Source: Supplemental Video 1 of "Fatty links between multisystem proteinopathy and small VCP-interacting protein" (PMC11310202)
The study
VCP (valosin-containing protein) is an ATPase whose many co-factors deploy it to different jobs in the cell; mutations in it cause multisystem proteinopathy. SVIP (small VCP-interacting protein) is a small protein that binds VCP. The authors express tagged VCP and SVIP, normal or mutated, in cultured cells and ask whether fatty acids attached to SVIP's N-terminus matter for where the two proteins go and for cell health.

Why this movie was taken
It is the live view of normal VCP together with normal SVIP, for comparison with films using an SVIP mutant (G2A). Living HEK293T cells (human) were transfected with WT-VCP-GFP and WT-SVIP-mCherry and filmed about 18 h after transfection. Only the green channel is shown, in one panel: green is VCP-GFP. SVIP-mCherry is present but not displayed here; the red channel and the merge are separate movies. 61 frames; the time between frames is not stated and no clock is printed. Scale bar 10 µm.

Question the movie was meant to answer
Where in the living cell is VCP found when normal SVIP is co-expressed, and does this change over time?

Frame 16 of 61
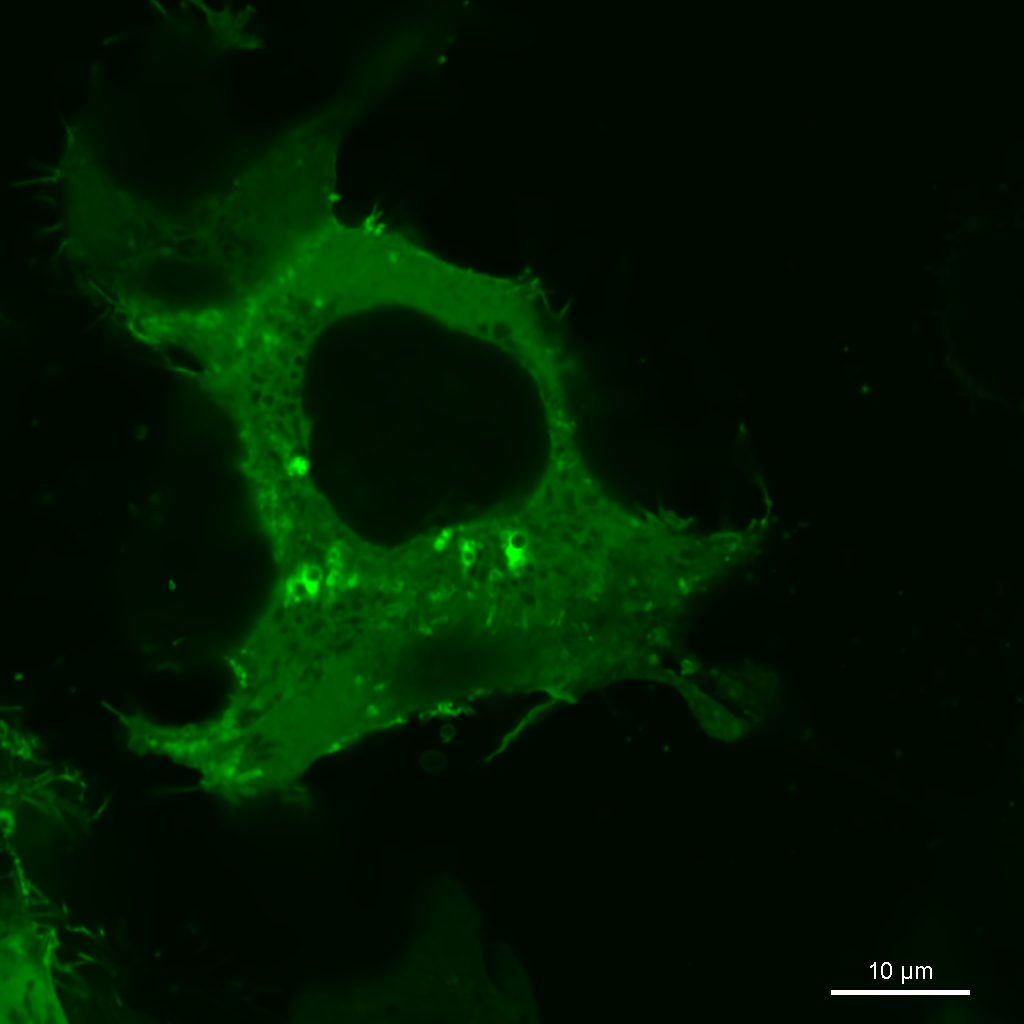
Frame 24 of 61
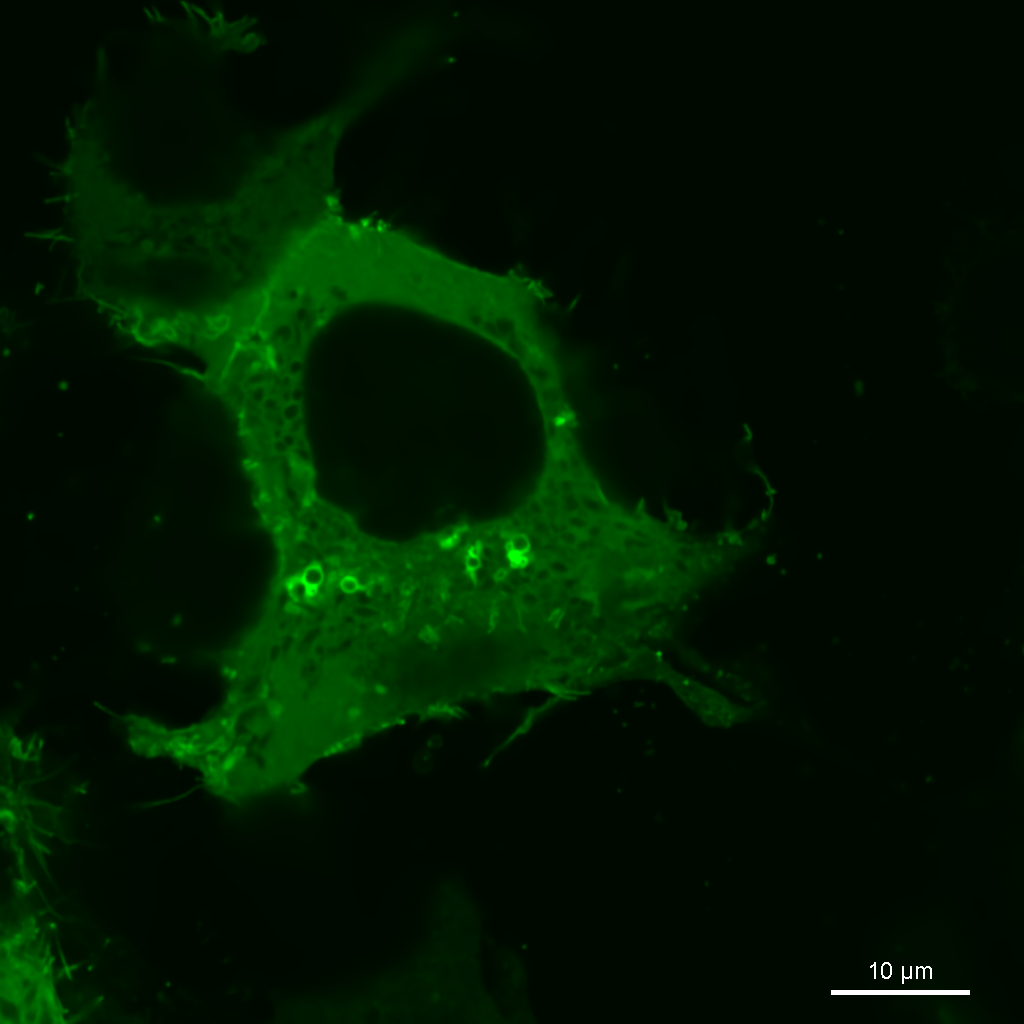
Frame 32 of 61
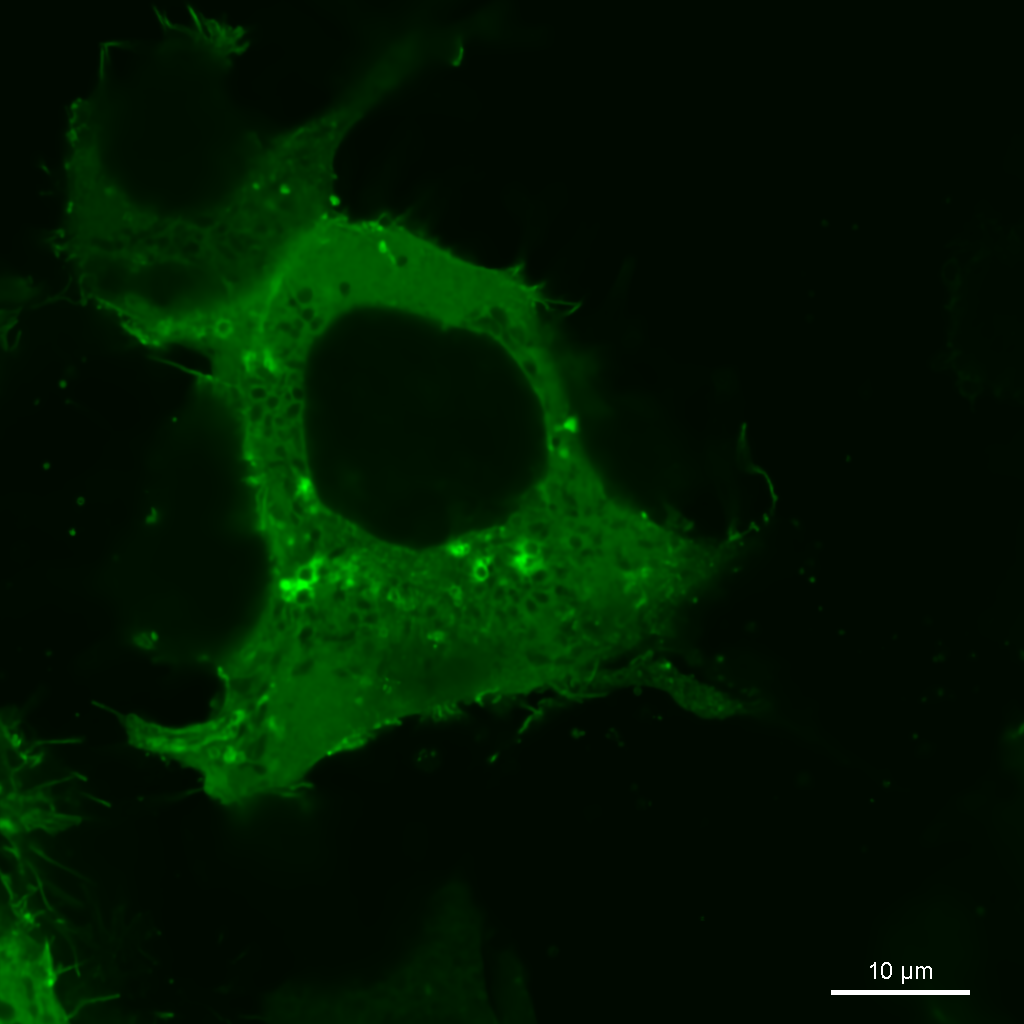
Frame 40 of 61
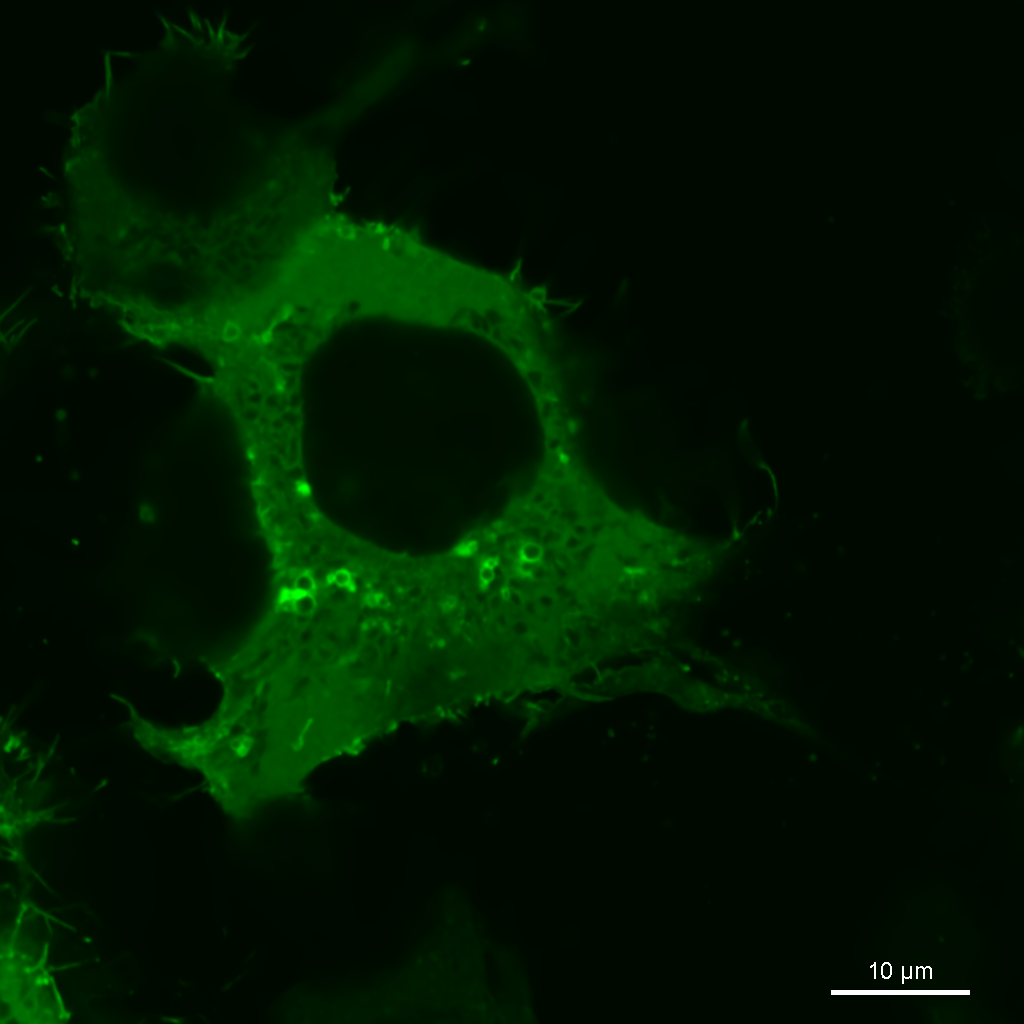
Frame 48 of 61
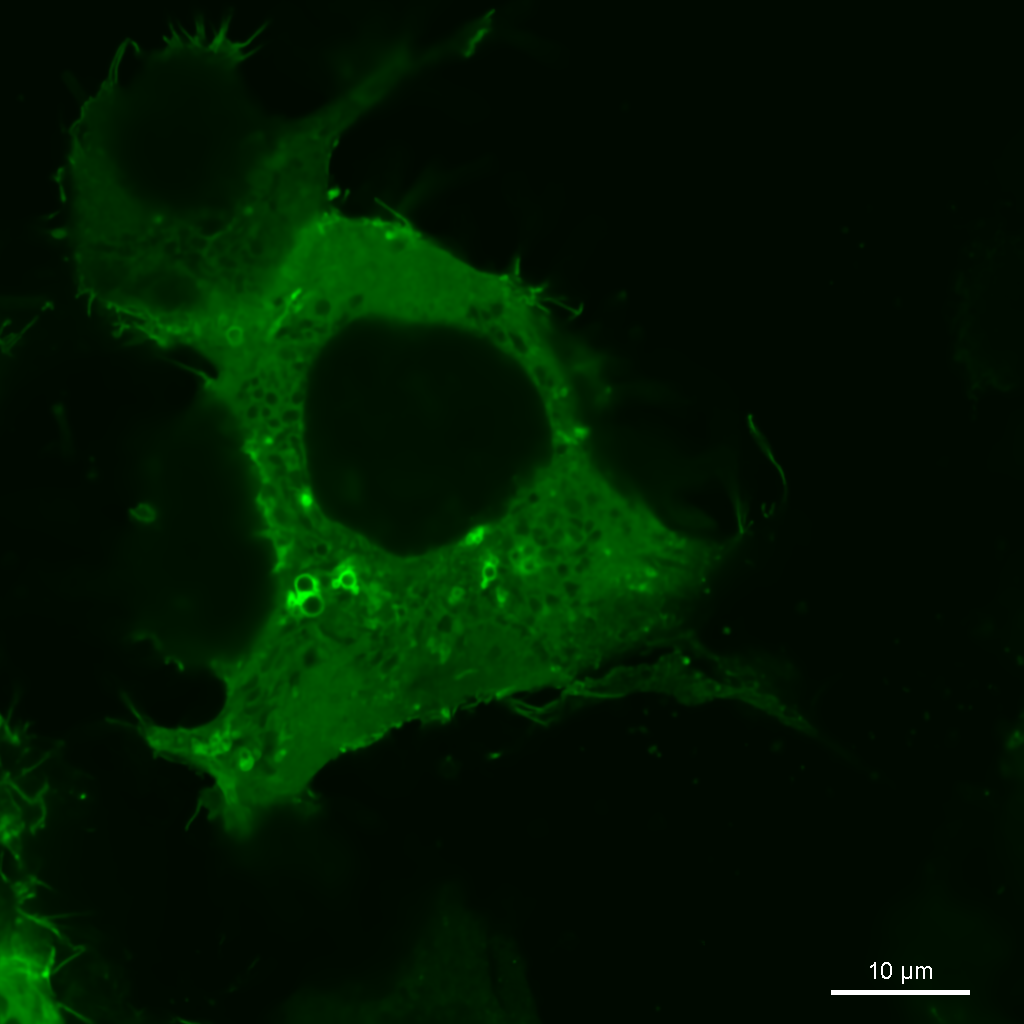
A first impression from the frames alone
A second kind of VCP ring, whose interior looks as bright as the cytosol. Seen: an isolated thin-rimmed ring, roughly 1.2-1.5 µm across by eye, stays in about the same place for some 30 frames. Its interior looks similar to the surrounding cytosol, whereas the perinuclear rings have dark lumens. At frame 18 it is more polygonal. Known: a closed endosome or lysosome should exclude cytosolic VCP-GFP, but an autophagosome or a cup of membrane encloses cytosol; VCP has established roles in autophagosome maturation. Inference: VCP (and perhaps SVIP) may mark a cytosol-containing compartment, such as an autophagosome, a membrane whorl or an invagination of the cell surface seen in cross-section. A small vesicle blurred by out-of-focus cytosol is the plain alternative, although dark-lumen rings of similar size resolve well in the same frames.

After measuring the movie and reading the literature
A VCP ring whose inside looks cytosol-bright
In one filmed cell, one small ring of VCP and SVIP really does look about as bright inside as the cytoplasm around it, but other small rings in that cell look just as bright inside, so blur or a flattened vesicle may explain it and no second kind of ring has been shown.

What the ring is cannot be decided from these files: that needs a z-stack, an autophagy marker, a lysosome marker and a fluid-phase dye, and none exists for this cell. Everything below concerns one ring in one cell.

The ring is real. It tracks through frames 18-50 with a rim-to-rim diameter of about 1.0-1.15 µm. A separate detector found it in 16 consecutive odd frames, 21-51, with lumen 0.95-1.06 of the outside level. Its mean green profile is 89 at the centre, 118 at the rim and 86-91 outside; SVIP gives 90, 122 and 85-92. So both proteins share the rim, and the lumen is close to cytosol in both colours, although single frames range from 0.84 to 1.09.

The proposed second kind of ring is not supported. A large perinuclear vesicle is dark inside, but in 84 detections of small perinuclear rings, from fewer vesicles, the lumen follows rim brightness; this predicts 1.12 times cytosol for our ring and 1.09 is observed. The test is weak: only 11 detections had so faint a rim, and crowding adds haze.

Other measurements go against dismissing it as blur. Unlabelled discs of similar size, probably mitochondria, do look dark, at about 0.72-0.75. Simulated dark spheres stay below 0.8 whether centred or cut off-centre. Only a flattened vesicle reaches the observed level, and flatness is an assumption.

By eye, the ring resolves out of a bright patch beside folded marginal membrane, starts polygonal, rounds up, and is touched by a tail about 1-1.5 µm long that is stronger in SVIP than in VCP. Continuity was not shown, and the colours may differ in focus.

The independent WT film, Video 8, does not replicate the finding: one chosen ring had a tail, but its lumen was well above cytosol. Bright rings were absent by eye in the G2A film and in MOESM13, whose labels conflict.

I favour a flattened, SVIP-coated endosome- or macropinosome-like vesicle (about 50%), over a membrane cup or fold (about 18%) and an autophagosome (about 17%). Macropinosomes with tubules are known in HEK cells.

The paper calls its vesicles autophagosome-like or lysosome-like, and the nearest earlier paper already put VCP on surface membrane and on vacuoles associated with LC3 and LAMP1 when SVIP is overexpressed. What is left is a small, single-case detail.

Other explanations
1) Autophagosome or phagophore enclosing cytosol, about 17%. For: lumen near cytosol level in both colours, shape closed, roles of VCP and SVIP in autophagy, LC3-associated VCP vacuoles in PMC3164199. Against: polygonal start, tail, site beside ruffles. Untested: no LC3 in any film.
2) Open cup, membrane fold or cytosol finger wrapped by surface membrane, about 18%. For: a true cytosol lumen fits the measurements without assuming flatness; folded membrane lies at the site. Against: ring looks closed for about 25 frames; no opening seen, but only one plane.
3) Other or undecidable, including the dimmer neighbour's protrusion, about 13%.
4) Noise, compression or bleed, about 2%: tracked over 30 frames in two channels whose tail signal differs.

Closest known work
Nearest opened: PMC3164199 (passages). Same: SVIP overexpression puts VCP on plasma membrane, foci and juxtanuclear vacuoles associated with LC3/LAMP1, needing G2 and the VIM, with imperfect SVIP-VCP overlap. Differs: HeLa immunofluorescence, and the mismatch there is VCP without SVIP, whereas the tail here looks SVIP-rich. PMC11310202 (source, passages): same vesicles, called autophagosome- or lysosome-like; no ring-by-ring lumen description. PMC2576169 (passages): SNX5-positive macropinosomes near membrane ruffles in HEK cells, extending tubules; no VCP or SVIP. Abstract openings only: PMC8325962, PMC7820495. Left as new: one live ring with a cytosol-level lumen and, by eye, an SVIP-rich tail.

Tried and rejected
Off-equator cutting as an explanation: rejected, since simulated spheres reach at most 0.77. Two detector scripts returned nothing and were rerun smaller. The detector also picks gaps and edges, so only perinuclear hits with a clear rim were compared; repeats of a vesicle across frames are not independent. Using a low percentile of a wide annulus as cytosol raises the target from about 1.0 to 1.09, and raises crowded rings more. The simulated PSF is Gaussian and assumed. Higher green than red rim at frames 18-24 was not pursued, as the channels may differ in focus. An earlier tail length of about 2 µm was an overestimate.

